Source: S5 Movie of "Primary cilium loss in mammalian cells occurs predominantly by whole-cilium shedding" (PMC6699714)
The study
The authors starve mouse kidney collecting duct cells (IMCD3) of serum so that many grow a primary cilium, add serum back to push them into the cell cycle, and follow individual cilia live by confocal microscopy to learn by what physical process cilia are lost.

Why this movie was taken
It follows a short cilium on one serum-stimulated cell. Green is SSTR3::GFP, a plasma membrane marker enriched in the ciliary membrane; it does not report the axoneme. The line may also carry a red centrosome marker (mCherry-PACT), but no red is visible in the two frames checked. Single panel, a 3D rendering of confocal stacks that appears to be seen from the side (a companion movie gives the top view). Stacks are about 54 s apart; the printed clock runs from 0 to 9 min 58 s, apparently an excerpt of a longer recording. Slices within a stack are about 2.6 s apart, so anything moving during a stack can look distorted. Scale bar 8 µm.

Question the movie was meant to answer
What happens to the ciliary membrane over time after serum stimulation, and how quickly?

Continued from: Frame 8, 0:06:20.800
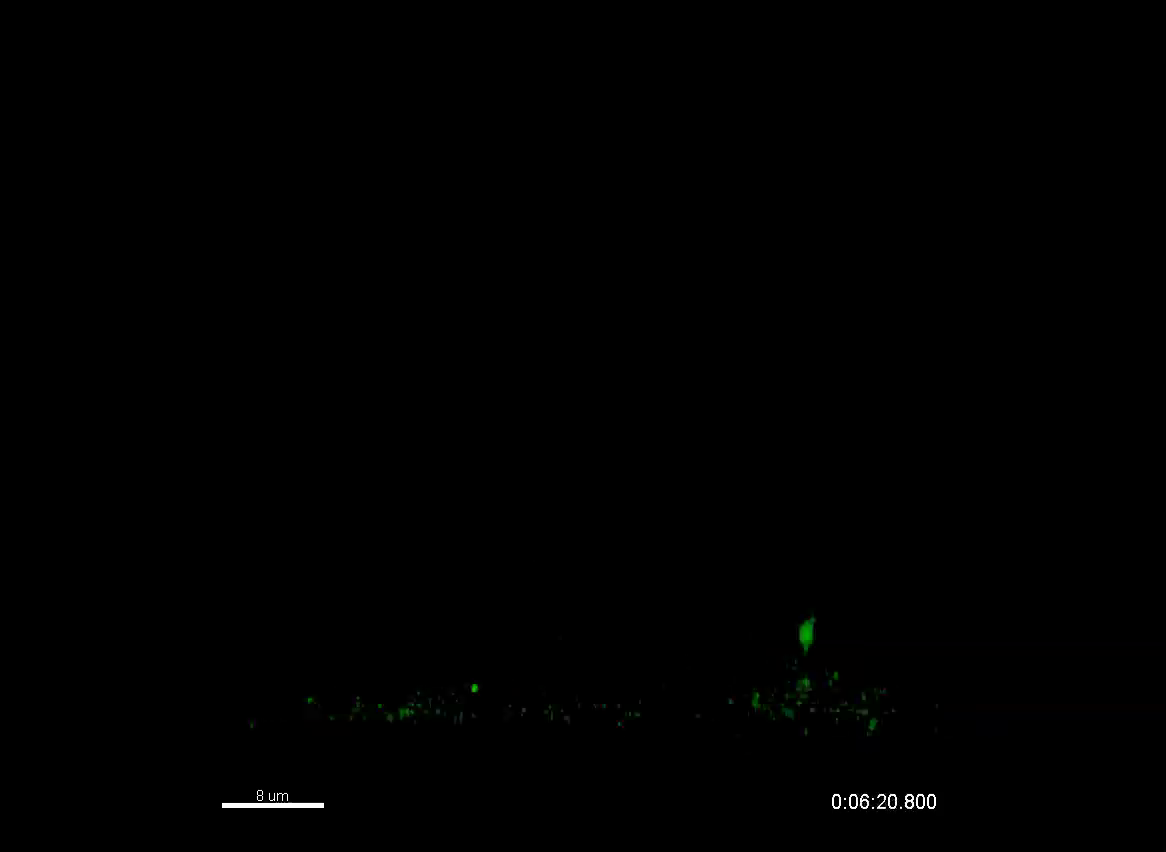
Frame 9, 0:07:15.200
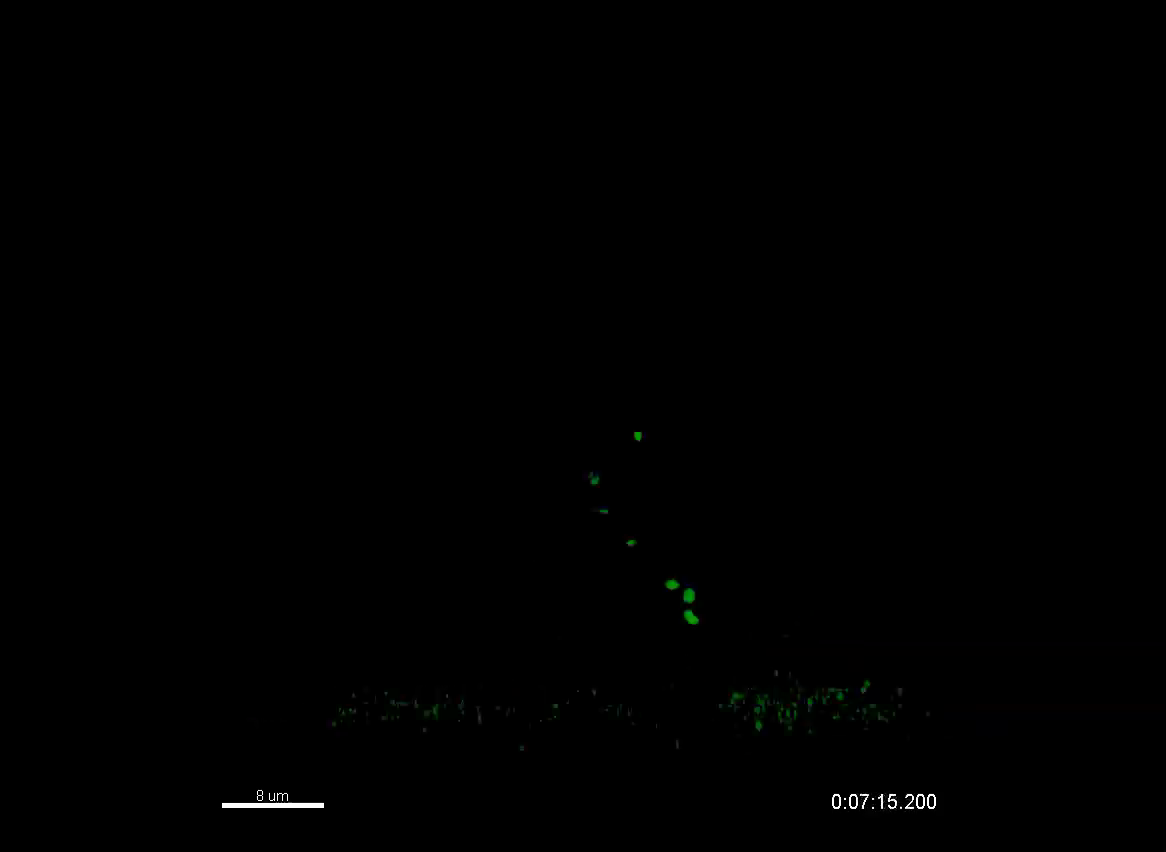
The cell has lost its cilium to the medium. Within one 54 s interval the SSTR3::GFP-rich membrane has vanished from its place above the cell, and bright labelled bodies now lie about 9 to 17 µm to the side, up to about 15 µm higher than the cilium was. After more than six minutes without clear progressive shortening, this favours abrupt shedding of most or all of the ciliary membrane over resorption. No bright stump remains, and the puncta below show no matching gain in signal, so separation was probably at or near the base. The sideways shift and lift in the last frame now look like late loosening or detachment.

The string of about seven bodies need not mean that the cilium broke up: slices are seconds apart, so one drifting cilium could be caught repeatedly. Their combined signal, about 1.7 times that of the cilium a minute ago, fits such repeats, though a cilium caught over 14 µm of height would also have to move vertically with the scan. The topmost body lies off the path of the rest, about 13 µm from the next one when seen from above, and may be a separate particle. Fragmentation or vesiculation remains possible. What made the cut, and whether the axoneme left too, cannot be seen with this membrane marker.

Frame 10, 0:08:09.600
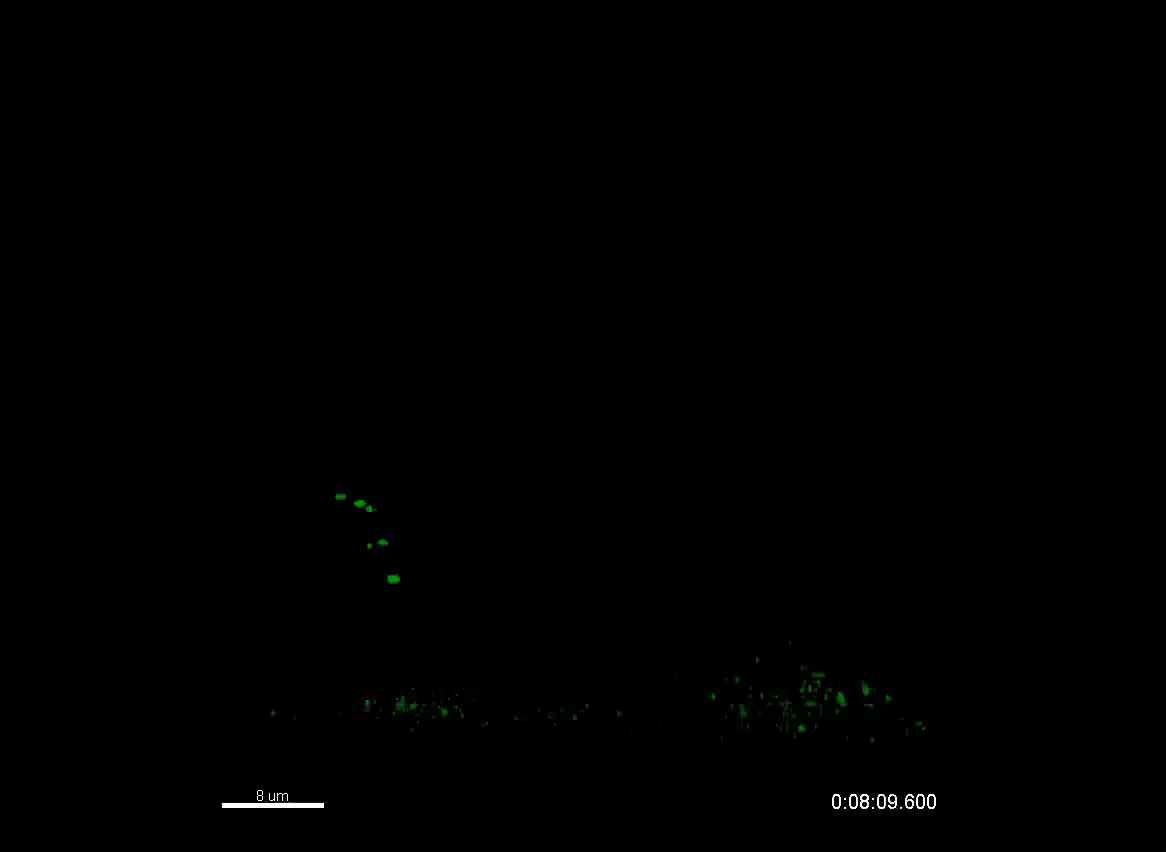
The cell's shed ciliary membrane is being carried farther away, with no sign of return. The SSTR3::GFP-rich bodies have travelled roughly 24 µm across the field in 54 s and now float above another part of the cell layer, some 34 to 37 µm from where the cilium last stood. That is farther than diffusion would probably take a micrometre-sized particle in this time, so convection in the medium is the likely driver. Such free travel leaves little room for a tether.

The string has become more compact, with about five or six bodies spanning some 6 µm in height instead of 14, and their combined signal is now close to that of the original cilium. Independent fragments would more likely disperse, so one released cilium caught several times is plausible. The offsets do not prove it: successive bodies are 1 to 2 µm apart, the size expected of a drift near 0.4 µm/s, but seen from above the string runs at a steep angle to the direction travelled since the last stack. Unless the flow turned, a group of fragments carried together fits as well.

On the parent cell, the puncta have rearranged and some reach higher, but no cilium-like projection or bright stump remains. Whether the axoneme left is still unknown.

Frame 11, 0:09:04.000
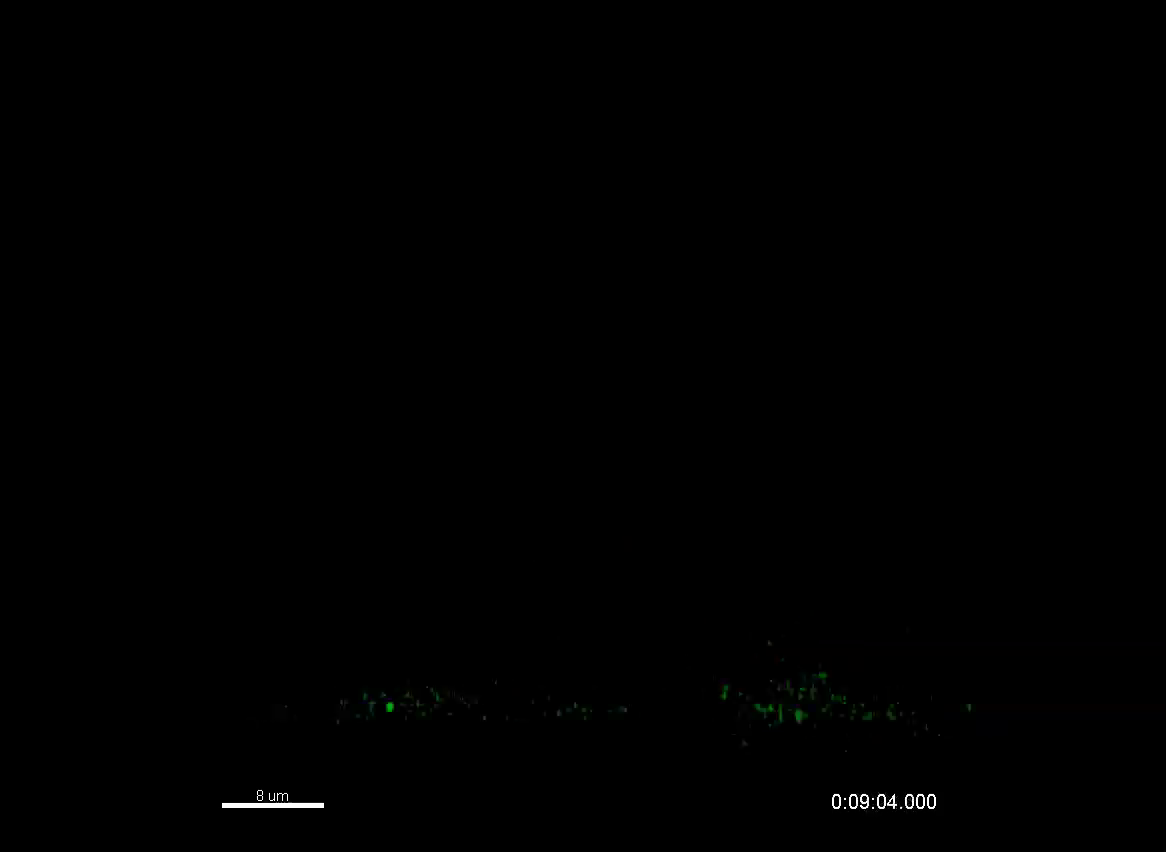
The cell's shed ciliary membrane has now left the imaged volume: every SSTR3::GFP-rich body that floated above the neighbouring puncta is gone within this 54 s. They were already within about 7 µm of the nearest side of the field, and drift at the previous rate, roughly 24 µm per interval, would more than cover that, so convection probably carried them out. Their joint disappearance fits one released cilium imaged repeatedly, though fragments swept along together would vanish too.

One brighter punctum, under 1 µm across, now sits in the neighbouring group, about 10 µm below where the lowest body was and, seen from above, only about 2 to 4 µm to one side of the string. Settling or capture of ciliary membrane there is possible, but it is smaller than the cilium was, and similar bright puncta have come and gone before.

The parent cell still shows only rearranging puncta, with no bright stump or new projection nearly two minutes after the loss was first seen. The membrane loss therefore looks lasting on this timescale, while the axoneme's fate remains unseen.

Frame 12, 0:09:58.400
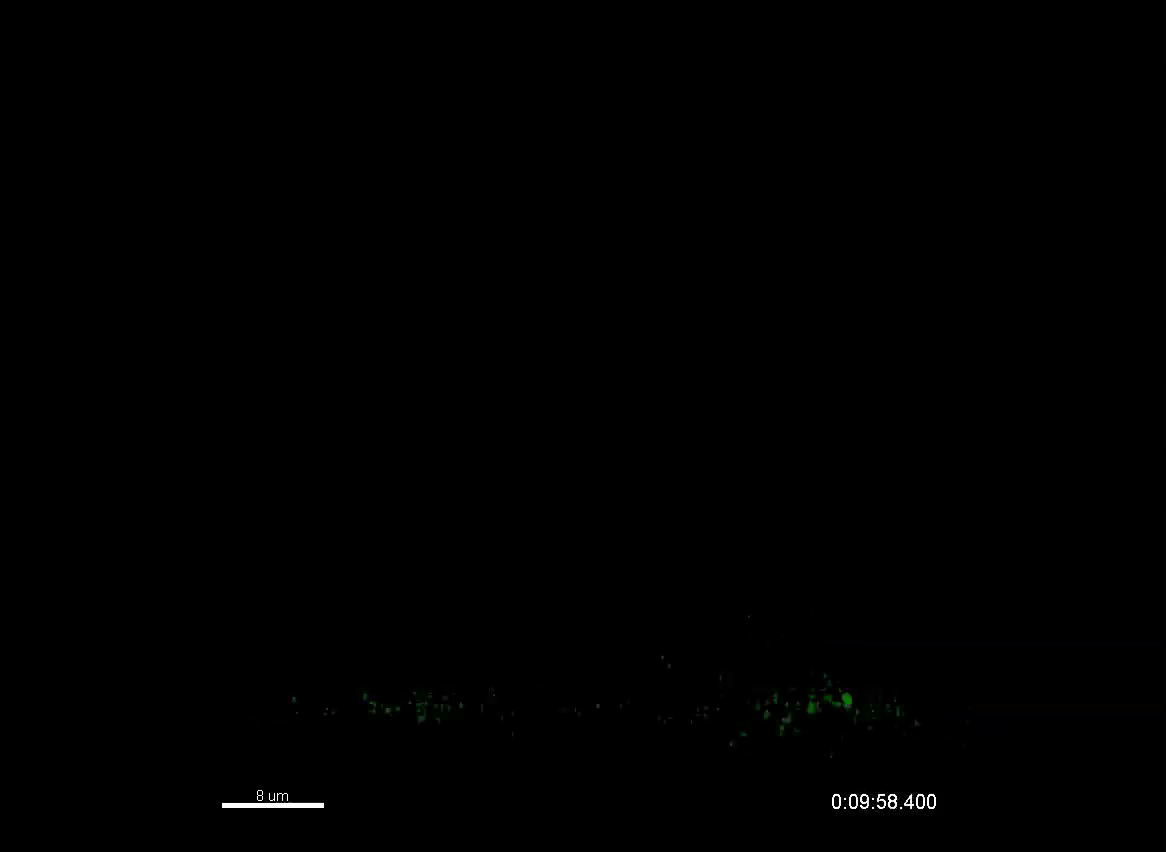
The parent cell remains without a visible ciliary membrane, 2 min 43 s after the loss was first seen, and nothing has drifted back. No SSTR3::GFP-rich projection stands above its puncta, so the cell has neither recovered the shed membrane nor visibly regrown a cilium in this time.

A brighter punctum, about 1 µm across, has appeared among the parent cell's puncta. It lies within their layer rather than standing above it, and similar ones have come and gone, so a vesicle or transient receptor cluster is likelier than a stump or new cilium. In the neighbouring group, the bright punctum seen a minute ago is no longer recognisable, which weakens the idea that ciliary membrane had settled there.

Across the excerpt, the membrane kept nearly its full length for over six minutes, then left within about a minute. That favours abrupt shedding over resorption for this cilium, though the cutting mechanism and the axoneme's fate remain unseen.

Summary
A primary cilium is a microtubule axoneme wrapped in specialised plasma membrane where receptors such as SSTR3 concentrate. Cells returning to the cycle generally lose it, because the centriole at its base is needed for division. This IMCD3 cell carried a short cilium whose labelled membrane measured about 3 µm at 0:00 and 2.3 to 2.7 µm from 0:54 to 5:26, without progressive shortening or obvious dimming. The cilium swayed, and from 3:37 it sat about 0.4 to 0.5 µm higher. At 6:20 it had moved about 1.5 µm sideways and risen again, base and tip together, so its connection was probably slack or already cut. By 7:15 the membrane had gone from above the cell, and bright SSTR3::GFP bodies floated in the medium about 9 to 17 µm to the side. They drifted roughly 24 µm further by 8:09 and had left the volume by 9:04. At 9:58 the cell showed no cilium-like projection.

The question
The movie answers partly: clearly for the fate and speed of this cell's ciliary membrane, but not for the mechanism. The membrane stayed outside the cell for over six minutes, then left within one 54 s interval, between 6:20 and 7:15. Loosening or scission may have begun earlier, at 5:26 to 6:20 or even 3:37. The floating bodies at 7:15 and 8:09, with no bright stump, favour shedding of most or all of the membrane over resorption. Slow shortening before the excerpt, or a small early loss, is not excluded. The axoneme is unseen. A starved cell in a companion movie still shows a cilium after 12 h, but single cells cannot show that serum caused the loss or how common it is. In other work on serum-stimulated IMCD3 cells with this marker, control cilia mostly resorbed gradually, and abrupt loss became more frequent after CCDC66 depletion (PMC12324684), so frequency needs many cells.

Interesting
1. The cilium rose and shifted before it left (3:37, 6:20). Its basal connection may weaken in stages, perhaps through a stretching membrane tether. In the starved companion cell the tip usually swings about three times as far as the base, which rarely moves over 1.4 µm in 90 s, so a base travelling with its tip at 6:20 is unusual. Confidence is low to moderate, since sway during a stack distorts position. Faster imaging with axoneme, centriole and brighter membrane markers would test this.

2. The shed membrane appears as several bodies, larger near the cell layer and smaller above (7:15). Their combined signal exceeds the cilium's at 7:15 and about equals it at 8:09. Repeated capture of one drifting cilium fits the excess, but would need it to move vertically with the scan in both stacks, and the string at 8:09 does not line up with the drift. Fragmentation, which would release many receptor-bearing vesicles, is therefore still open. Confidence in either is low. Simultaneous multi-plane imaging, or electron microscopy of material collected from the medium, would distinguish them.

3. Small labelled particles floated above the cells before the loss (two at 0:00, one at 2:43). They could be vesicles from cilia or plasma membrane, suggesting ongoing release alongside whole-cilium shedding, or merely debris. Confidence is low, as their origin was never seen. Purifying vesicles from starved, serum-stimulated and cilium-lacking cells and probing for SSTR3 and axonemal proteins would help.

